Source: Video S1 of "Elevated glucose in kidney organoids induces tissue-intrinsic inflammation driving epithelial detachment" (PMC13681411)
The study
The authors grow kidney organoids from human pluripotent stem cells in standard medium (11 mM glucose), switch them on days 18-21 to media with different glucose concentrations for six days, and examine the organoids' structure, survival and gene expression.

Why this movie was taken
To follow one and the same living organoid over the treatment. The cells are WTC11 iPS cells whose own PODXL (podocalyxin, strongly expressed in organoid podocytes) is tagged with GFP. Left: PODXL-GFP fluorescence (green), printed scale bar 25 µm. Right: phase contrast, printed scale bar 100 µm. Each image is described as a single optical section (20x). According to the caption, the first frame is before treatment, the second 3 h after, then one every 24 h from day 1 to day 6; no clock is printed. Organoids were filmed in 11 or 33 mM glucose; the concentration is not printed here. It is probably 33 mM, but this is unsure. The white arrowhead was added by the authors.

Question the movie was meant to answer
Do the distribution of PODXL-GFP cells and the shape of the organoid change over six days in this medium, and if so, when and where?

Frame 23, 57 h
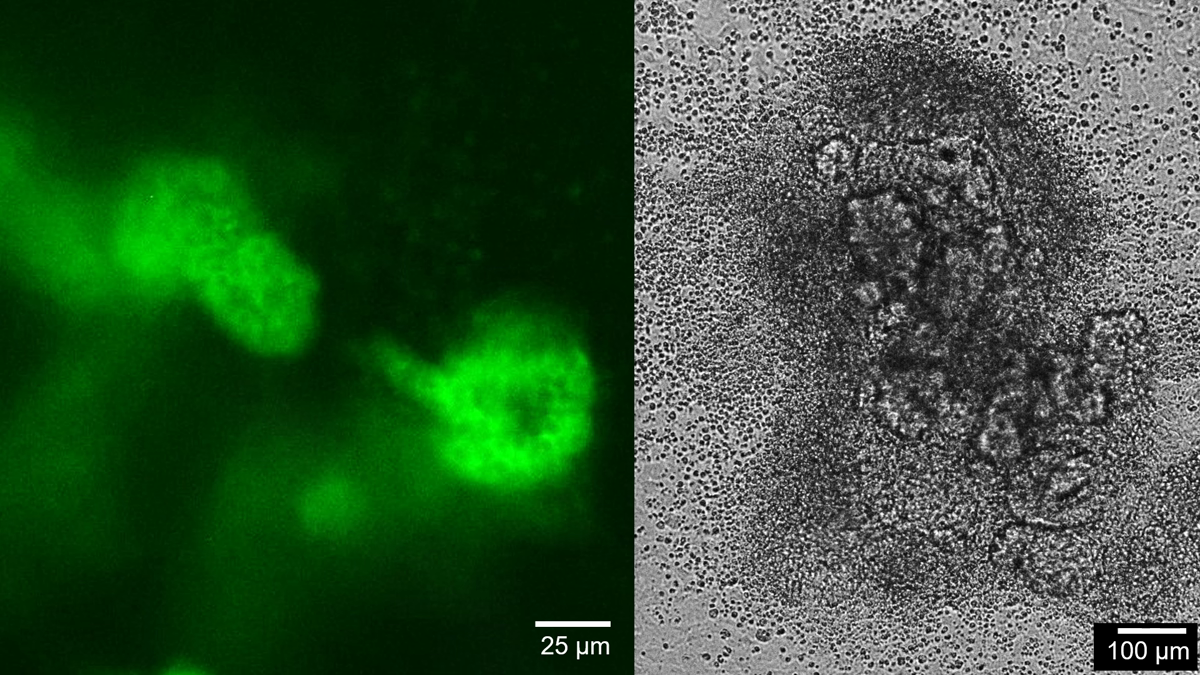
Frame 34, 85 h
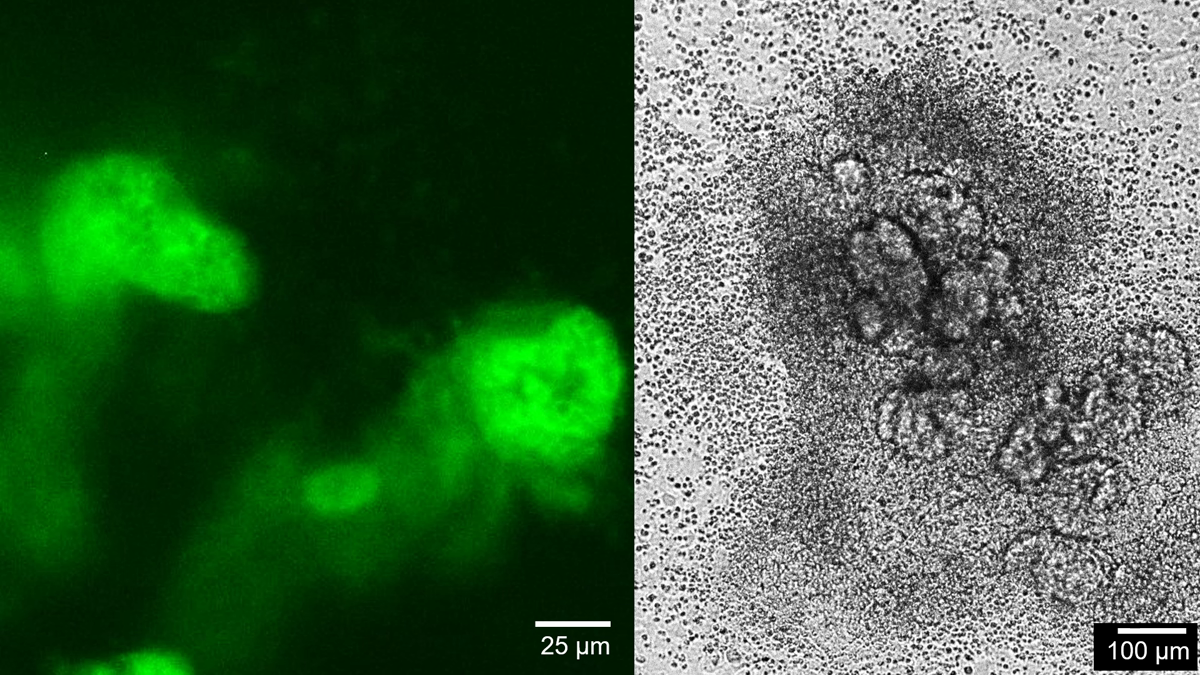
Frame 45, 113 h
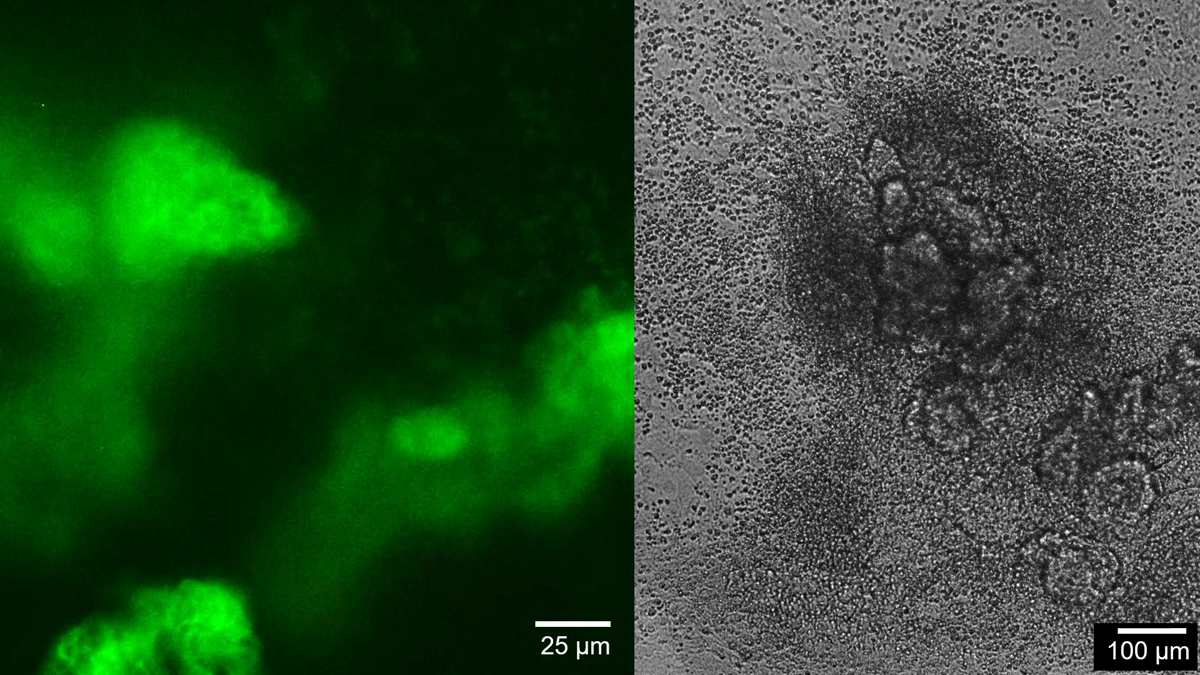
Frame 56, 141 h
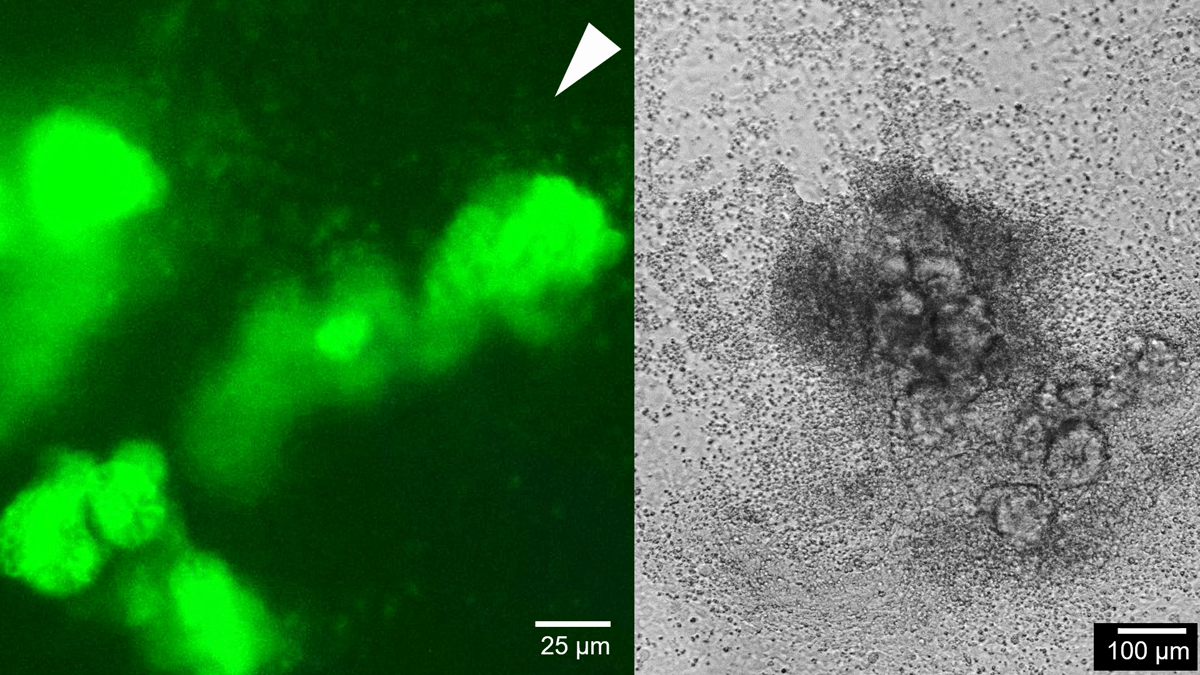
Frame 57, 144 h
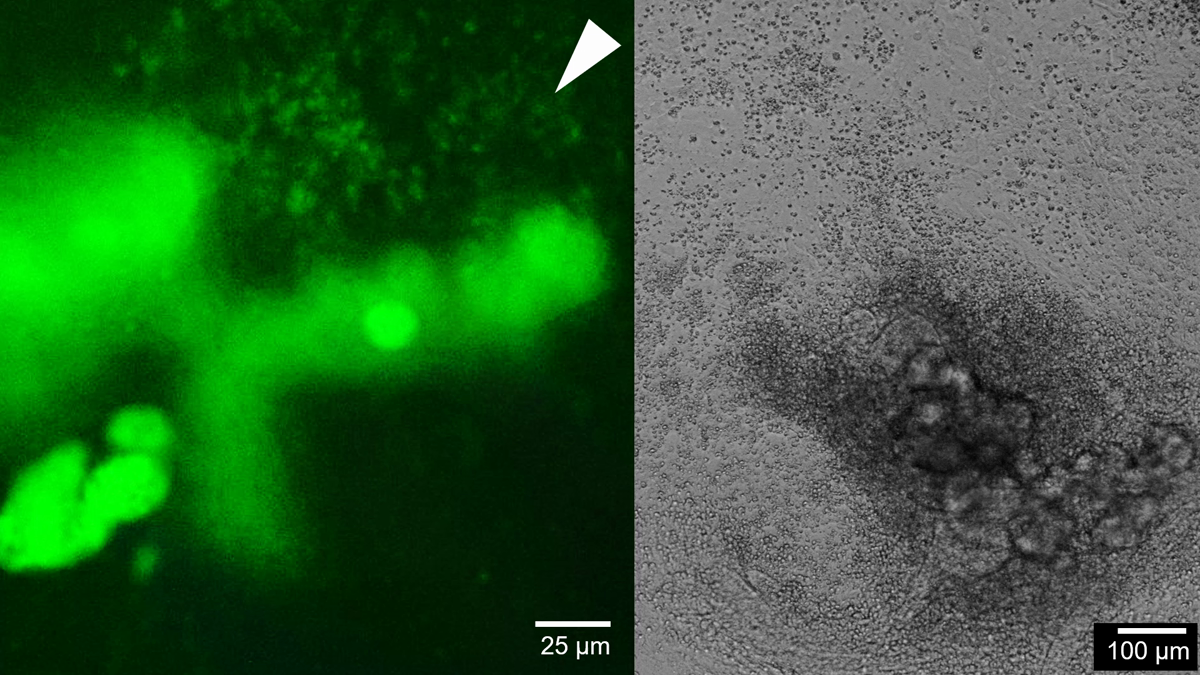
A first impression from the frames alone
PODXL-GFP specks collect on one side of the organoid only. Seen: in the last picture a dense scatter of specks fills the area beside the wedge and the row, thinning toward the arrowhead. The equally open area on the opposite side of the row stays almost empty, with only isolated dots. The bias is already faintly visible at frames 45 and 56. Known: cells released into medium or dying throughout the tissue should spread more evenly. Inference: release may be local, or the specks may be adherent podocytes or membrane left on the substrate where tissue pulled back, like a footprint. Phase contrast fits the second idea, because tissue withdraws from one end of the field. A tilted focal plane could also hide specks on the other side.

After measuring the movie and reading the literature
Green spots gather beside one podocyte row
In the last picture of one kidney organoid, green podocalyxin-tagged spots are about ten times denser on one side of a row of podocyte clusters than on the other, in a view that shows only part of the organoid; the authors already report this kind of local podocyte outgrowth, and its cause was not tested here.

What could not be tested comes first. There are no tracks, z-stacks, death stain or fixed stage reference, no 11 mM movie, and the main figure of this experiment (Fig. 2H) could not be opened. The cause of the pattern is therefore open.

What is seen: in the last image of one organoid, very probably in 33 mM glucose, green specks are about ten times denser above a row of podocyte clusters than below it (23.5 vs 2.3 per 10^4 pixels; 93 vs 8 specks). Specks pasted into the emptier side were recovered 194 times in 200, so low contrast does not explain it. The bias holds at every threshold in 3 of the 5 images after 3 h. It is threshold-dependent in frame 56 and reversed in frame 36. The scatter is visible from the third image, earlier than reported; how empty the first two images are depends on the tissue mask.

The claim must be narrowed. The GFP panel shows only part of the organoid at any plausible scale, so this is one side of a row, not one side of the organoid. Speck size does not identify them: about 5.5 um by the printed bar, about 7 um by the bar in Fig. S2G, about 10 um by my overlay, and automated registration supports the overlay in only 2 of 7 images.

The footprint idea is undecided, not refuted. Specks are not enriched on former GFP tissue when they first appear, in raw coordinates. In the last two images the answer reverses with the coordinate frame, and the stage could be realigned only for the first pair. Focus also remains open: the last image has sharp specks beside a blurred row, although sharp objects on the emptier side argue against a simple tilt.

The second movie shows a right-sided scatter on days 3 and 4 (71 vs 30, 129 vs 46), 2 of its 7 distinct images; the other days are weaker or mixed, and haze adds false detections. Its day 1 and day 2 panels are the same picture. Stills at 11 mM show no visible scatter.

The source paper already reports outgrowth of PODXL+ cells beside podocyte aggregates and marks this area as that of 'future outgrowth'. The nearest independent paper opened, PMC6279764, describes podocytes migrating out of plated organoid glomeruli. What is left as new is a side count in one partial field. The most likely reading is ordinary local podocyte outgrowth; whether it is polarised needs whole-organoid z-stacks with a fixed stage reference.

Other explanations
1) Focal plane (about 15% as main cause of the bias; likely contributor to the late jump). For: one optical section; in the last image specks are sharp and the row blurred. Against: lower-left clusters and isolated lower dots are sharp in the same image, and the bias occurs at frames 25 and 47 in different focus. Not excluded without z-stacks; the injection control does not address it.
2) Footprint left by retreating tissue (about 12%). For: aligned on the right-hand cluster, specks are denser on former GFP tissue in frames 56 (8.5 vs 3.0) and 60 (13.0 vs 7.3), and slightly in 25 and 36; raw frame 36 also (1.31 vs 0.77). Against: raw frames 56 (2.7 vs 5.7) and 60 (4.6 vs 14.4), frame 47 in both modes, and no enrichment at first appearance (raw frame 25, 1.10 vs 1.11). Undecided, because the stage could be realigned only for the first pair (z 15.6; later pairs 4-7). The end of the phase field from which tissue withdraws appears to lie mostly outside the GFP field, but that rests on a visual overlay.
3) Dead cells or debris (about 8%). Dark dots fill the phase field from the first image while green specks do not. No speck-to-phase match was found, which fails to identify the specks either way.
4) Display scaling: background runs 13-42 between images; it can distort growth over time, not the within-image bias, though in frame 56 it makes the bias threshold-dependent.

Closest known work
PMC13681411 (source, opened): same specks in the same place, called podocyte detachment and outgrowth. Left as new: only a count of side bias in one partial field. PMC12440011 (its preprint, opened at passages): same. Nearest independent paper, PMC6279764 (opened at passages): plated human organoid glomeruli adhere and PODOCALYXIN+ SYNAPTOPODIN+ podocytes migrate out around them; no high glucose, no sidedness in the passages read. PMC4620584 (opened, no match for spreading or detachment). PMC8645964 (podocyte death or detachment review, seen in search, not opened).

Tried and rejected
Automated GFP-to-phase registration, free and around hand-set anchors: mostly spurious or edge-of-search optima; frame 60 preferred scale 4.2, against my visual 2.4. Speck-to-phase matching: no convincing peak. Footprint test: sign depends on coordinate frame and image. Stage-drift alignment: valid only for the first pair. My earlier statement that S2G supports a 45-50 um bar is withdrawn: its bar is drawn longer and implies about 32 um (by eye). Side finding: in mmc3 'Day 1' and 'Day 2' show the same picture apart from the label (GFP correlation 0.994, phase 1.000), so they are not separate time points.

